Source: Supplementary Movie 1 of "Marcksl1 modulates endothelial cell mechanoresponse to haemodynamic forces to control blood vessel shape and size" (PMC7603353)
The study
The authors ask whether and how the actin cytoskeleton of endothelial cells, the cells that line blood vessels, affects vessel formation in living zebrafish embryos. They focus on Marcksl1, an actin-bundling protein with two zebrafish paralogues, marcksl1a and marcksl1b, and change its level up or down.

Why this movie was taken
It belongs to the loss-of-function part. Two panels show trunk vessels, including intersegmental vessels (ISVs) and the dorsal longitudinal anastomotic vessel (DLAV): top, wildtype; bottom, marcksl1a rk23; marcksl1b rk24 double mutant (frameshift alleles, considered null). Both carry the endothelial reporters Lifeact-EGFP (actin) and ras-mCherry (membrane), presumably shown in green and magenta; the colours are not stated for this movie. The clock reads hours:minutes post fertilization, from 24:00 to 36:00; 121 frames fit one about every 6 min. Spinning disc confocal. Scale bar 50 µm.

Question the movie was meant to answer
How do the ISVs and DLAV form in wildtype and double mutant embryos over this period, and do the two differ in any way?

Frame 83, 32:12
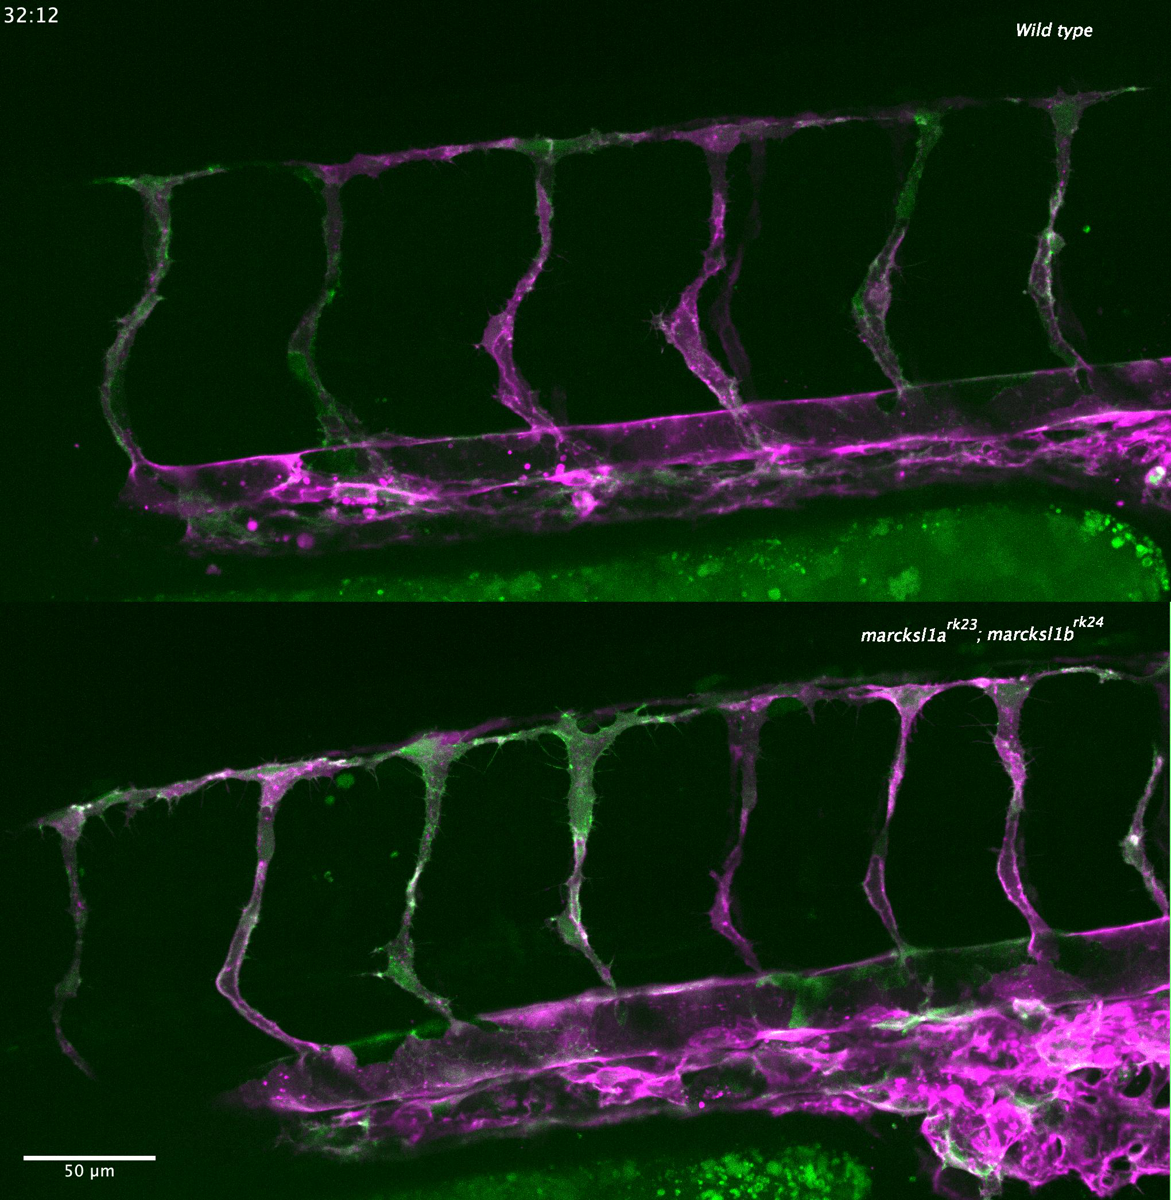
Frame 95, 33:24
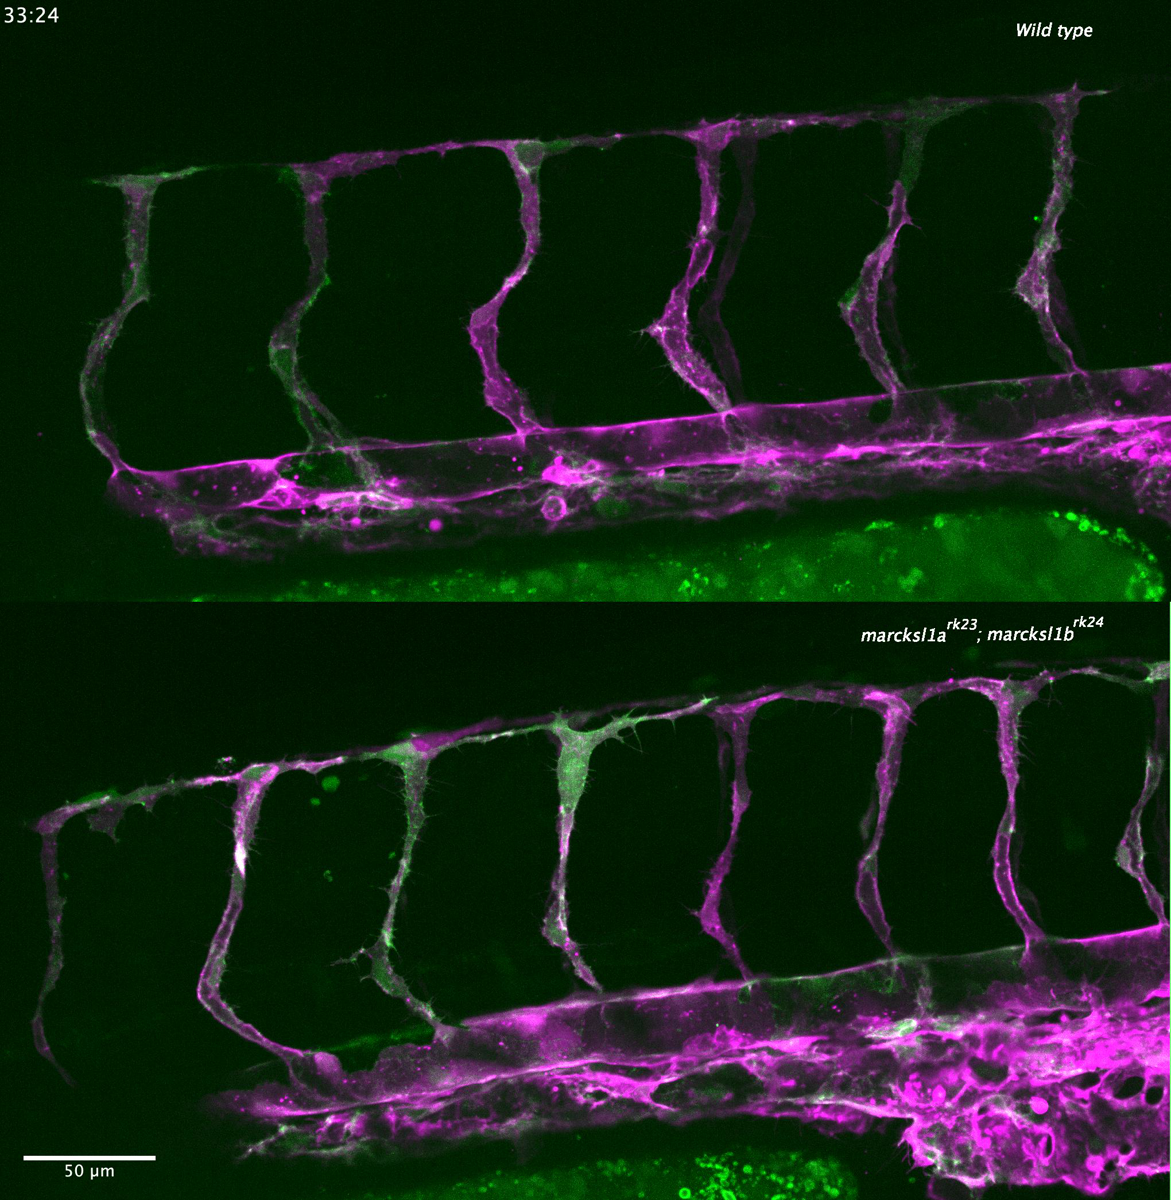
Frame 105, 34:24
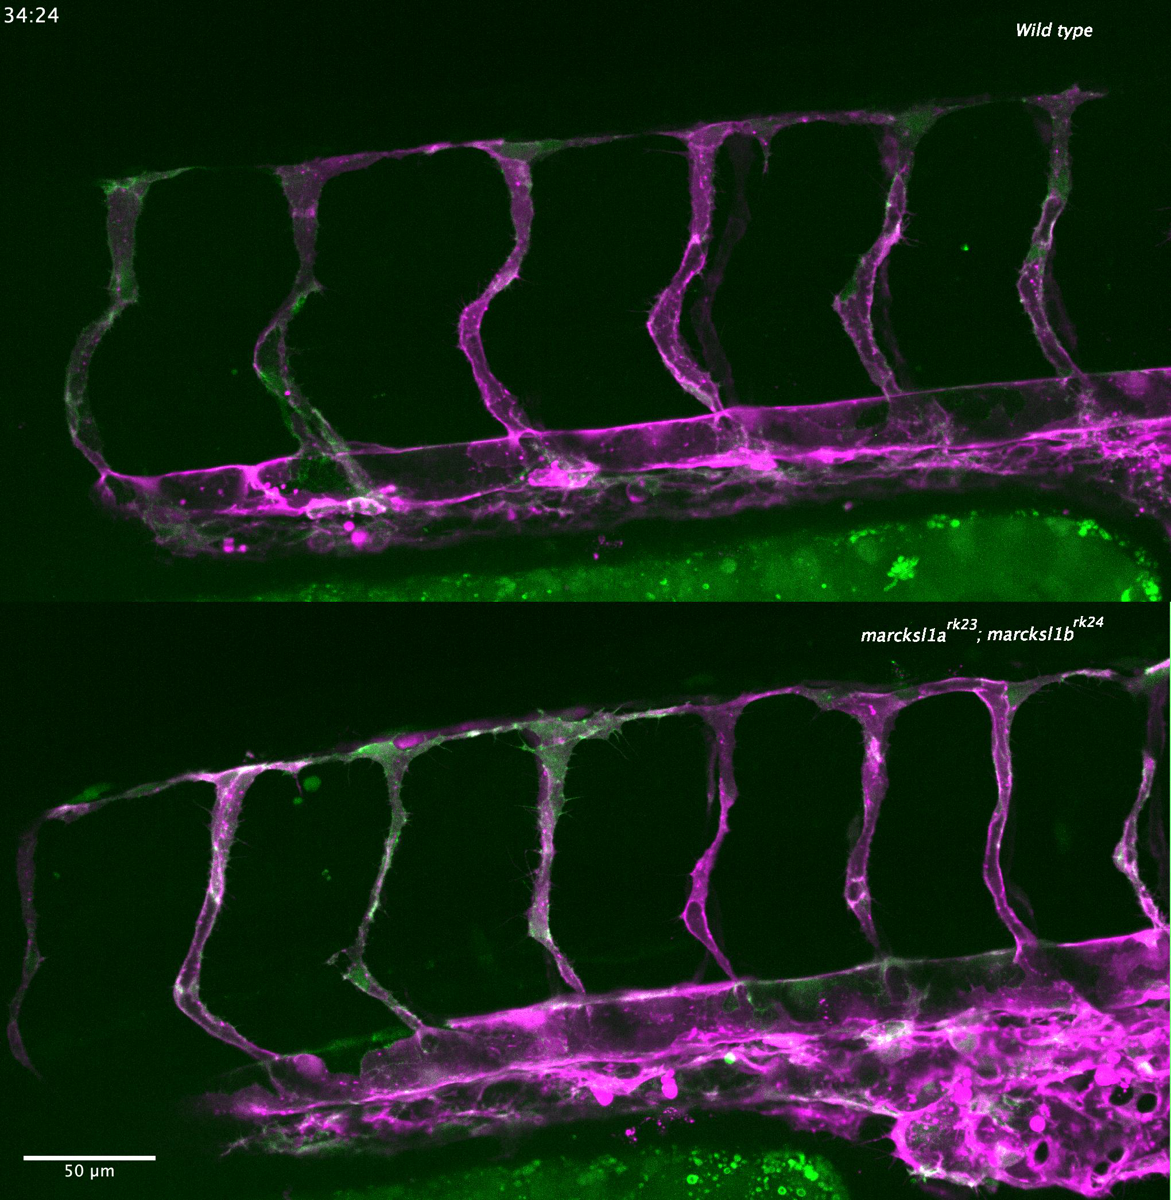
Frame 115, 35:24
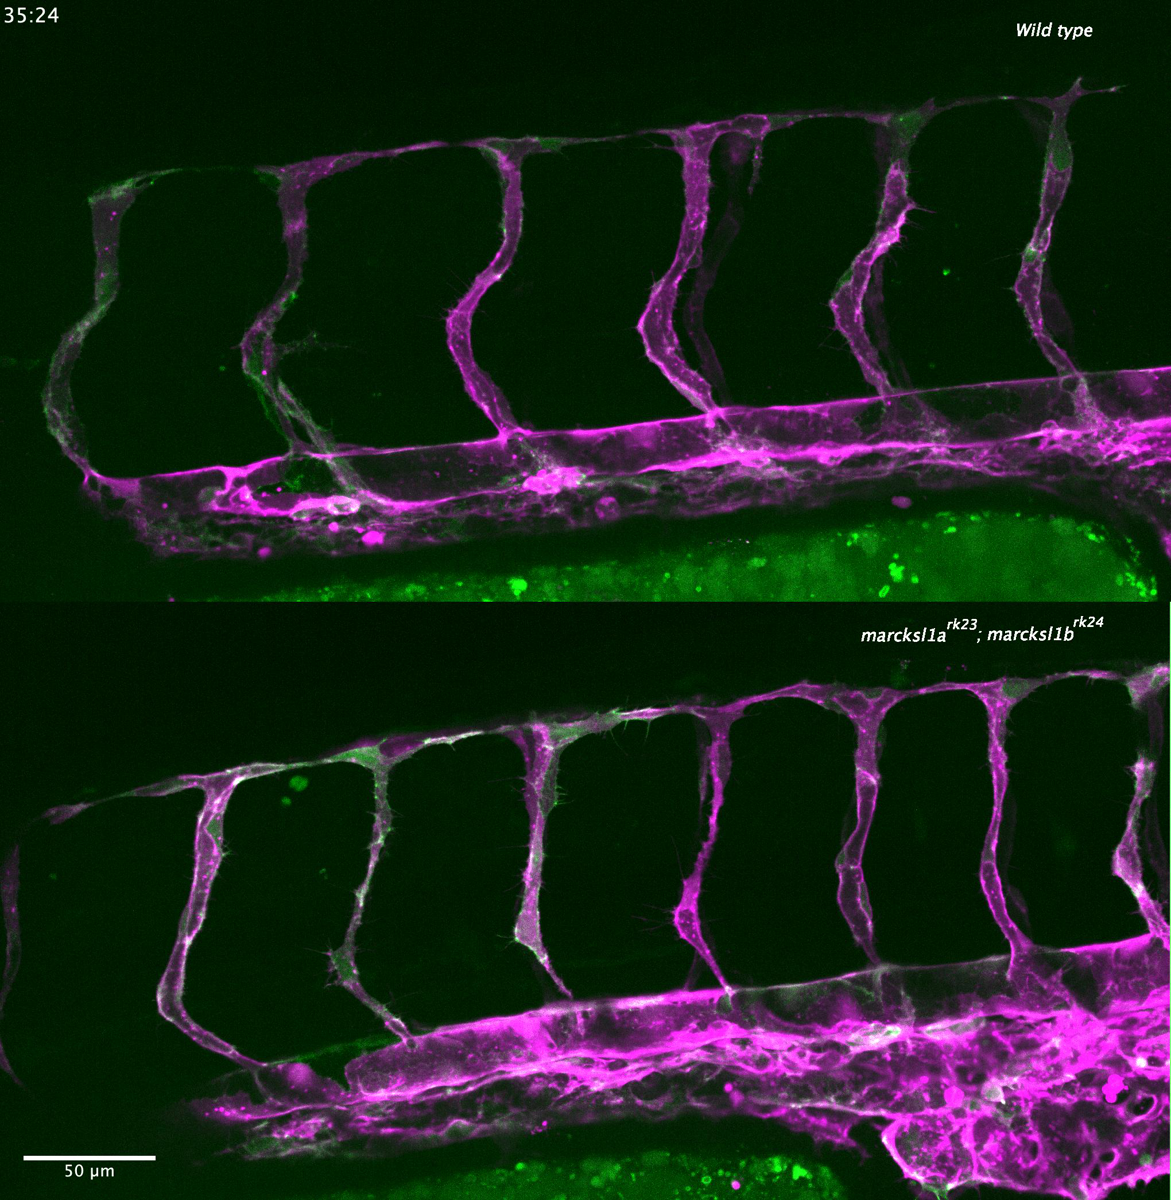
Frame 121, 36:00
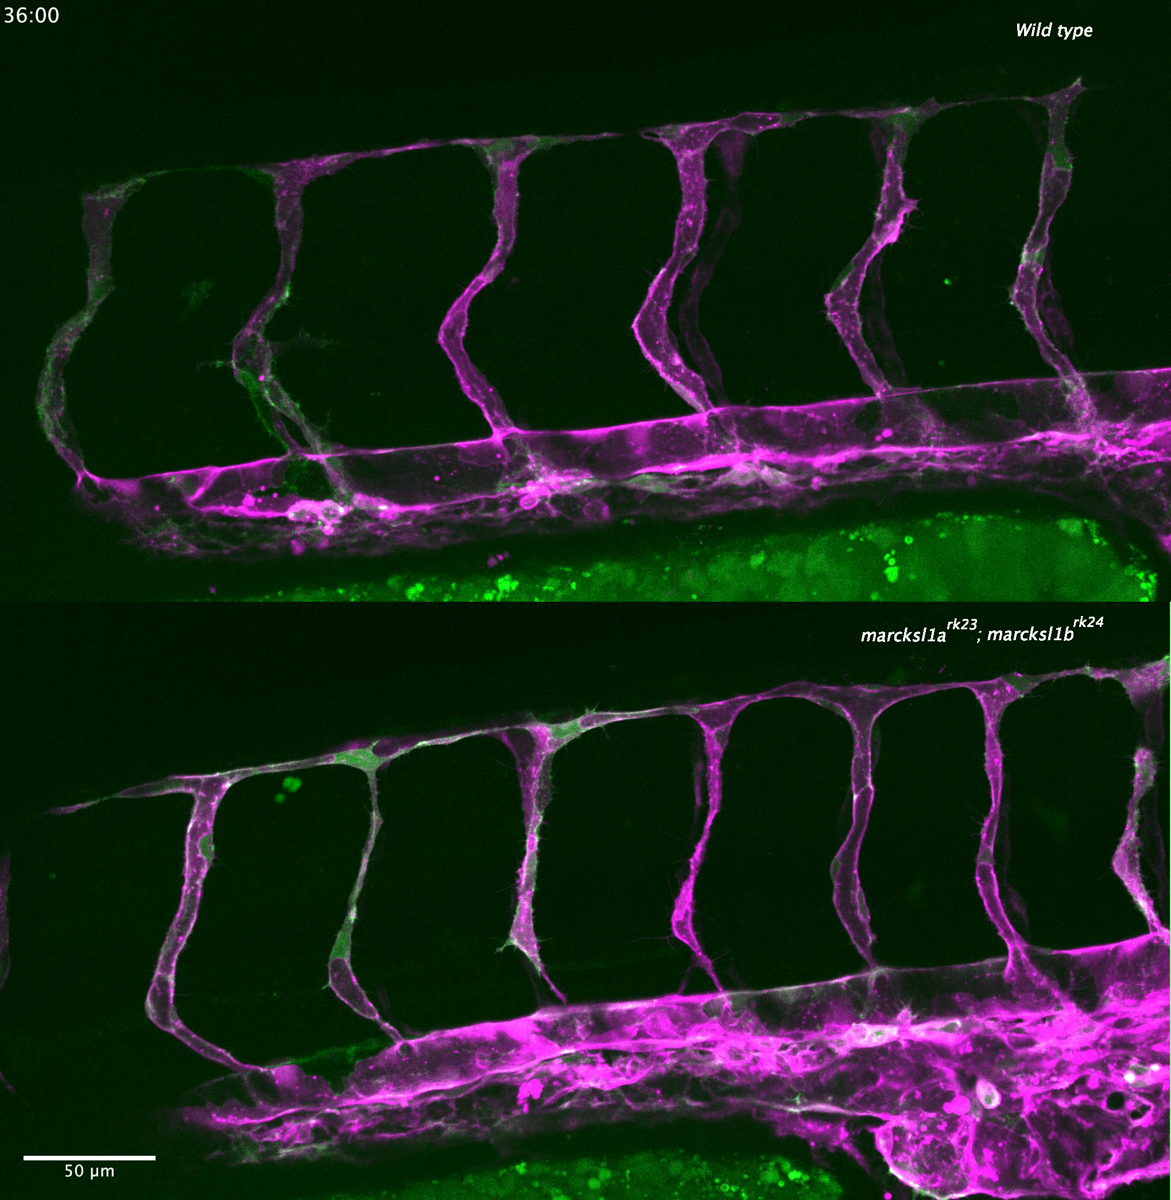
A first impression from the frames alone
Mutant ISVs are slightly thinner than wildtype, and none balloons. By 36:00 most central and posterior wildtype ISVs are broad tubes, while several mutant ISVs keep cord-like halves. My notes give outer widths of about 5.8-9.9 µm in six wildtype and 5.2-8.5 µm in six mutant ISVs. Losing an actin bundler might be expected to soften the cortex and let pressure widen the tube, yet no mutant segment balloons. Marcksl1 may promote cell spreading or tube expansion, or mutant lumens may simply be open for less of the time. Ranges overlap, there is one embryo per genotype, and the mutant field lies further caudal.

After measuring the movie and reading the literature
Vessels lacking Marcksl1 are thinner, as already published
In the one fish lacking both Marcksl1 genes, five of seven small trunk vessels ended narrower than all six measured in the one normal fish, with two as wide as normal and the count depending on where the edge is drawn; the paper itself already reports and measures this narrowing at two days.

The test that matters cannot be run: with one embryo per genotype, filmed at different trunk levels, this movie cannot show that genotype narrows the vessels. What it shows is narrower vessels in one embryo.

I followed six wildtype and seven double-mutant intersegmental vessels backwards from 36:00. With edges at 20% or 30% of each vessel's own brightness, five of seven mutant vessels end narrower than every measured wildtype vessel; at 40% it is three of seven. Means over the last hour are 8.5 and 6.7 µm (30%). Two mutant vessels are as wide as wildtype. The finding depends on method: a fixed grey threshold shrinks two dim wildtype vessels and abolishes the difference, and a 50% profile edge leaves 6.0 against 4.9 µm without separation. Leaving out partly tracked vessels keeps the gap, 8.9 against 6.5 µm. The gap widens between about 31 and 33 hours, but in the well-tracked vessels some gap is already there, so I do not claim an onset.

None of seven mutant vessels balloons, and neither does any of six wildtype ones. Whether mutant tubes are thin or simply less open stays unsettled. Long cord-like stretches sit mainly in two mutant vessels, yet wider rows still differ, and the two-walled fraction is similar. Axial level remains possible, although wildtype vessels do not narrow caudally and mutant sprouts were not visibly late.

The source paper already holds the result. It cites this movie for normal migration and the start of lumen formation, then reports narrower vessels at two days and delayed lumenisation. Fig. 3 gives 8.27 against 10.7 µm for arterial and 9.25 against 11.5 µm for venous vessels. Supplementary Fig. 6 shows fewer cells and divisions, and segments of single mutant cells in wildtype hosts are narrower; smaller cell area in vivo was not significant. The authors propose impeded apical expansion. So the reader's suggestion that Marcksl1 promotes tube expansion, or that lumens open less, matches the published view. The premise that losing the bundler softens the cortex does not: in Movie 2 extra Marcksl1b swells one vessel to 27-37 µm at its widest, against 13-17 µm in the control.

Beyond this paper, rasip1 mutants show a similar set of narrow vessels, delayed lumens and few cells, in another gene. What is left as new is earlier-stage widths from one embryo of each kind, which is a hint only. Low interest.

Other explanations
1. Late or incomplete opening is the whole story. For: 2 of 7 mutant ISVs reach wildtype width and two others hold the longest cords. Against: rows of at least 4.5 µm still differ by 1.03 µm (all rows 1.55; 35% edge), though that cut is partly circular. Wall-to-wall distance 5.3 v 4.7 µm with similar two-walled fraction (0.47 v 0.40), which does not support fewer open rows; but that detector missed much of bright W3. About 15% as sole cause; likely a contributor.
2. Axial level or developmental stage. For: the mutant field is nearer the caudal plexus. Against: wildtype ISVs do not narrow caudally (slope -0.1 to +0.6 µm per ISV over frames 75-120; mutant -0.2 to +0.3), and by eye mutant ISVs reached the dorsal side about as early as wildtype (widths, images). Levels cannot be matched, so about 20% as main cause.
3. Brightness or threshold artefact. A fixed threshold hides the gap; relative thresholds shrink its significance at 40-50%. About 10%.
4. Cortex softening on loss of the bundler should balloon vessels: 0 of 7. The paper argues the opposite, that gain of Marcksl1 weakens the cortex.

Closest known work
PMC7603353 (source, opened): same genotype, reporters, direction and candidate causes; differs in stage (50-52 hpf) and in sample size. Left as new: only earlier-stage widths from one embryo each.
PMC8380458 (passages opened): rasip1 mutants have generally reduced ISV and DA diameter, recovering by 5 dpf, with delayed, discontinuous ISV lumens and fewer nuclei per sprout. Same kind of phenotype; different gene, and sprouting is also sluggish with junctional defects.
PMC10798624 (passages opened): she mutants have a wider dorsal aorta at 1-2 dpf; opposite direction, different vessel and gene.
PMC11550478 (search listing only): Rasip1 and lumen initiation.
No independent Marcksl1 loss-of-function vessel study appeared in four searches.

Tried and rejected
First tracking run mis-scaled and missed the vessels. Fixed-threshold outlines give no difference and are confounded by brightness. Two-wall detector unreliable on bright vessels. W2, W6 and M7 are only partly tracked, and early M7 is contaminated, so results were repeated without them. The clean onset at 33 h in my first draft is withdrawn.

